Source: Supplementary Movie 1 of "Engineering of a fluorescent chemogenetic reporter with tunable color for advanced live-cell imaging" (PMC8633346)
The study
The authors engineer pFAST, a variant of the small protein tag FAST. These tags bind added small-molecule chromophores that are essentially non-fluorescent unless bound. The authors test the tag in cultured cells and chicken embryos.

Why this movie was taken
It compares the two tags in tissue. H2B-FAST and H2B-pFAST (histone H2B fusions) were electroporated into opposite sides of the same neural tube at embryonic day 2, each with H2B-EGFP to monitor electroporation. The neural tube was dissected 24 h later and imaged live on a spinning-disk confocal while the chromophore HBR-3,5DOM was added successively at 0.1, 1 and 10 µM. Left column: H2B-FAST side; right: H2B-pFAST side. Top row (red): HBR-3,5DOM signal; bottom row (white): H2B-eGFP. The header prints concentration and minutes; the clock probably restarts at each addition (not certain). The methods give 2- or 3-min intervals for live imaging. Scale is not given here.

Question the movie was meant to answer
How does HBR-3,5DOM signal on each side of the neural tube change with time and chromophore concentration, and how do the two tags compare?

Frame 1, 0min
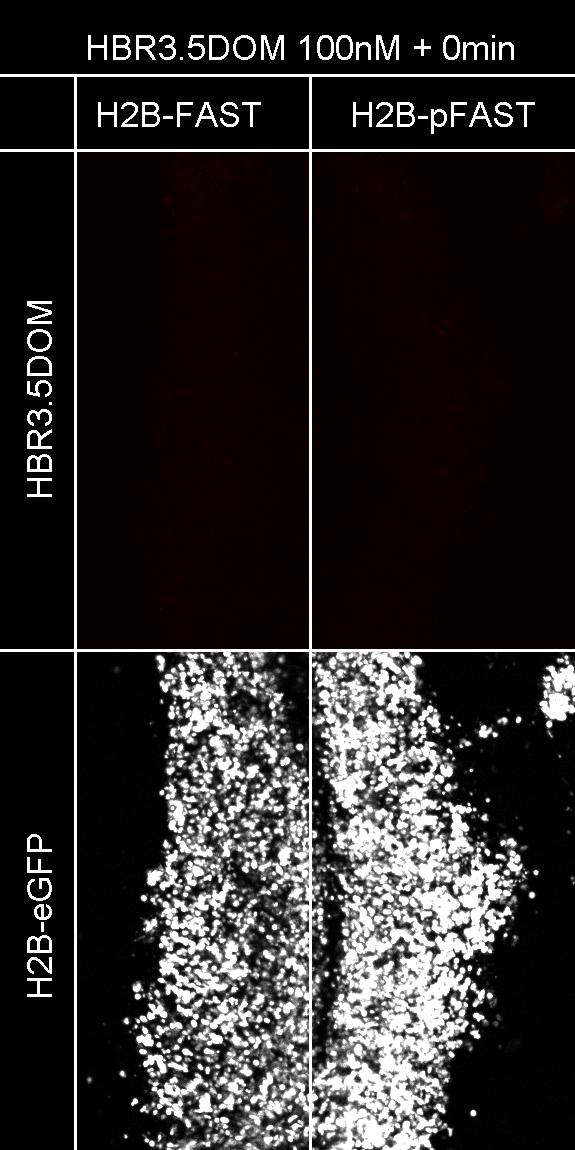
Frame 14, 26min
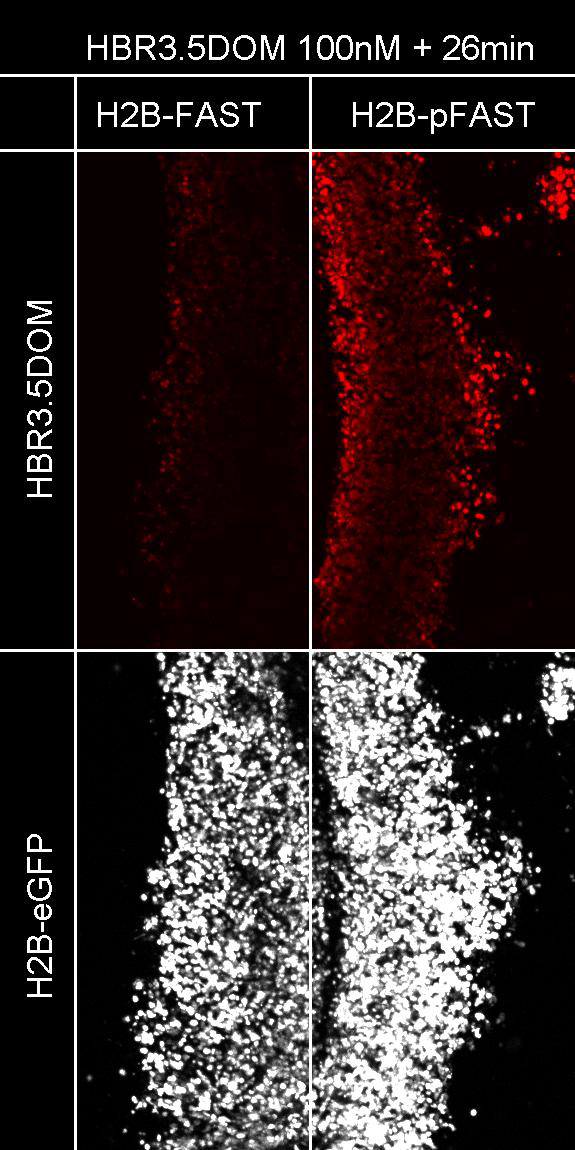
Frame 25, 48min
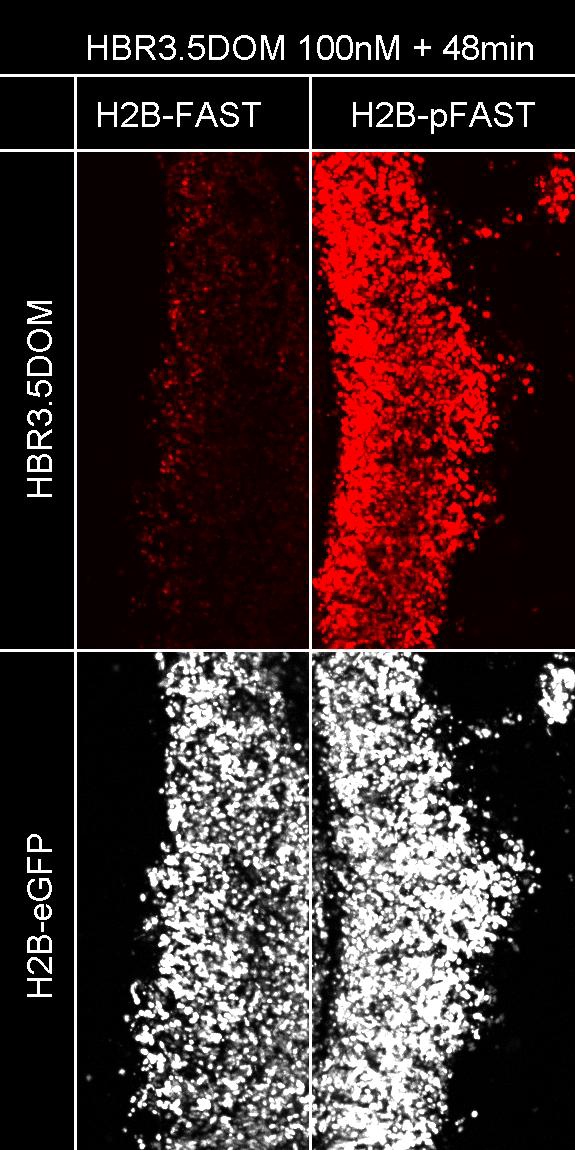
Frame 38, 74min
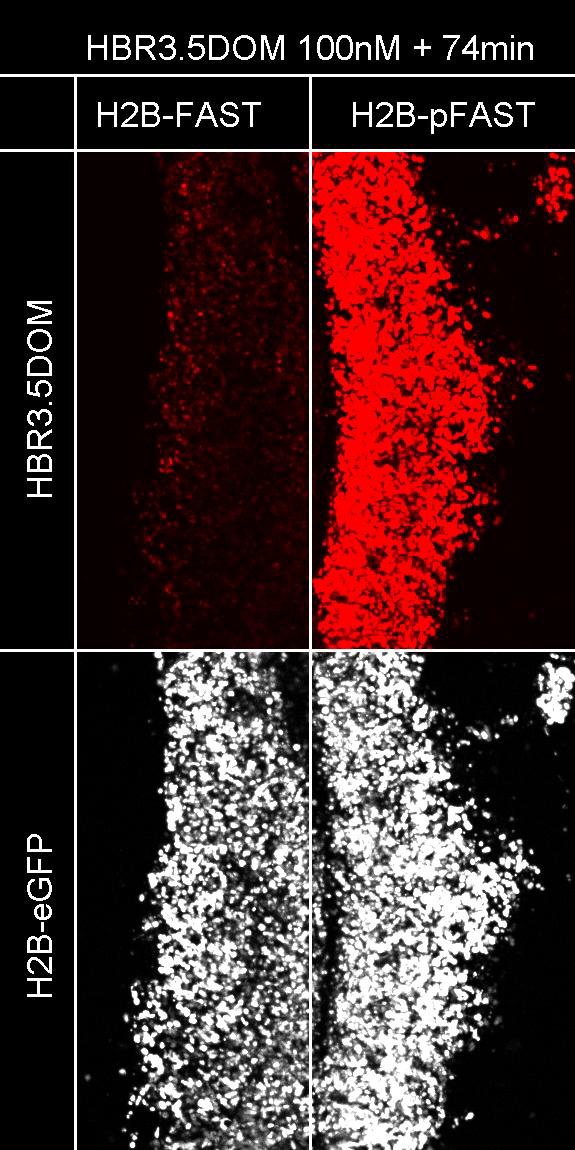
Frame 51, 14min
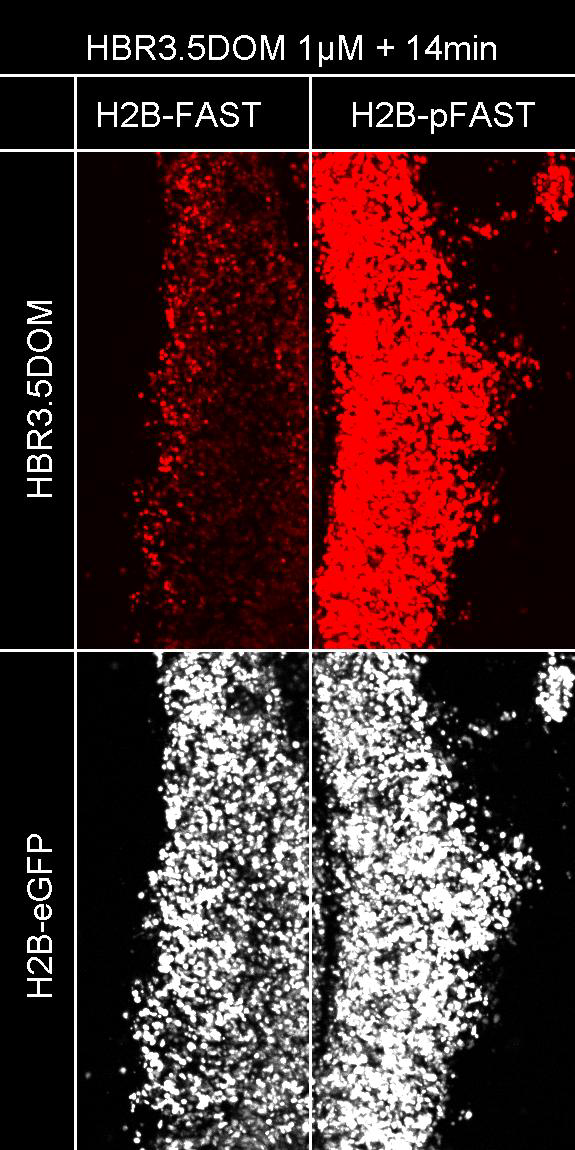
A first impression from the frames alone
PFAST chromatin fills as two slow fronts that meet in mid-wall, then responds at every depth together to the next dose. Seen: at 100 nM the isolated cells light first, then both borders, and the mid-wall catches up only by about 60-66 min. At 1 µM (frames 48-55) the wall rises at about the same time at all depths. Established: a diffusing ligand moves more slowly through dense immobile binding sites. Inference: tagged chromatin buffers the dye, so the tag delays its own staining, and that brake is lost once most sites are filled. Brightness during the first hour would then report depth and tag density as well as affinity. The tenfold larger dose alone could also speed the second rise.

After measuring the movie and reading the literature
Tighter-binding tag may slow its own dye
In one piece of chick neural tissue a dye lit the edges first and the middle later, and this lag was about twice as long on the side carrying the tighter-binding tag; the likely but untested reason is that the tag soaks up dye on its way in.

What cannot be settled comes first: this is one explant, the tag pair is not repeated in any other movie, and no test of tag density under one dose is available. The cause below is inferred.

The tissue is not seen in section. The tube was slit along the roof plate and laid flat under agarose, apical face to the glass. Each half runs from a cut dorsal edge to the ventral midline, so the first reader's 'outer and luminal surfaces' are the lateral edge and the midline.

The fronts are real. At 100 nM isolated cells light first, then both borders of the pFAST half, then its middle. The middle lags the lateral edge in 10 of 10 row blocks of both halves. FAST shares the bath, and its lateral edge rises in the same frame, but its lag is shorter: 9.4 min (7.9-10.9) against 20.7 (16.0-23.9) in unclipped pixels. pFAST is slower in 9 of 10 blocks, or 8 of 10 with clipped pixels included, when the lags are 13.6 and 9.2 min. Pixels chosen by GFP alone give 18-23 against 8-10 min, excluding zero in 8 of 8 comparisons.

Known affinities differ about sixteenfold. In a simple model, diffusion without tag sites makes pFAST lag less than FAST; micromolar sites reverse this. That favours the tag buffering its dye.

Several results go the other way. Matching pixels by final red level leaves little excess (12.3, 8.4, 7.9 against 11.2, 11.6, 6.4 min). Measured from the midline border, the unclipped pFAST lag is 12.2 min, overlapping FAST. Denser pFAST regions are not reliably later, and denser FAST regions are earlier. No model setting fits all four lags. The halves also differ in borders and loose cells. I give buffering as a major part 0.6.

The 1 µM claim is weak. Most central pFAST pixels are clipped; the rest still lag by 2.4 min, about one frame, in 8 of 8 measurable blocks, though not relative to the midline. FAST, mostly empty at 100 nM, also speeds up to 3.8 min. In Movie 7 a dark competitor displaces dye edge first in 10 of 10 blocks in both competitor panels, faster at tenfold dose, while washing gives no such front. Dose alone therefore matters, and 'brake lost once sites fill' is not isolated.

The text reports saturation within tens of minutes, not spatial order. Supplementary Figs 15 and 19 were not available. The nearest opened work is the binding-site barrier for antibodies. What remains is a practical hint: at low dose, early brightness may mix position with affinity.

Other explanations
1. Access and geometry only (0.3 as the whole story). For: FAST is edge-first too; the halves differ in exposed borders, thickness and loose cells at the pFAST edge; red-matched lags are alike. Against: a purely slower pFAST half should lag longer at 1 µM as well, but measured 2.4 against 3.8 min (few unclipped pixels).
2. Nonspecific dye retention. For: FAST half also needs low effective D in the model. Against: alone it does not separate the tags. Probably contributes.
3. Display saturation. Explains most of the apparent simultaneous 1 µM rise. Does not make the 100 nM order: GFP-selected, unsaturated medians keep it.
4. Larger dose rather than filled sites. FAST, about 9% occupied at 100 nM by its KD (inference), also speeds up; Movie 7 fronts are faster with tenfold competitor although sites start dye-loaded. So 'the brake is lost because sites are filled' is not isolated; about even between the two for pFAST.
5. Focus, bleaching, splice (<0.05): GFP steady in the 100 nM phase; no duplicated GFP frames (minimum frame difference 10.5).

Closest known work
Nearest: PMC8895951 (opened), binding-site barrier: high-affinity antibody is held near its entry point. Same principle; differs in antibody, tumour, slow time scale.
PMC4335178 (opened): immobile buffers slow calcium diffusion. Same physics, inside neurons.
PMC9338144 (opened): diffusion and reversible binding model of nuclear haematoxylin staining; fixed sections, no affinity comparison.
PMC5378102 (opened): covalent chemical-tag ligands penetrate tissue quickly (10 min as strong as 3 h); a contrast.
PMC5618792 (opened): FAST:HBR-3,5DOM KD; cells only.
Left as new: a side-by-side hint, one explant, that a reversible fluorogenic tag of higher affinity delays its own dye in live tissue. Nine searches (titles and abstracts only) found no such report.

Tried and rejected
Density test: not robust and opposite in sign on FAST (the script stopped before the FAST-middle fit). Red-level matching: went against the excess, kept as adverse evidence; superseded in part by GFP-only selection, whose caveat is a low red plateau at the pFAST edge for the same GFP (45-133 against 116-228 in the middle, medians). Strong form of 'all depths together': rejected. Late reference for 1 µM (frames 75-79): rejected, drift. First model used pFAST KD 0.02 µM; replaced by 0.06 µM.

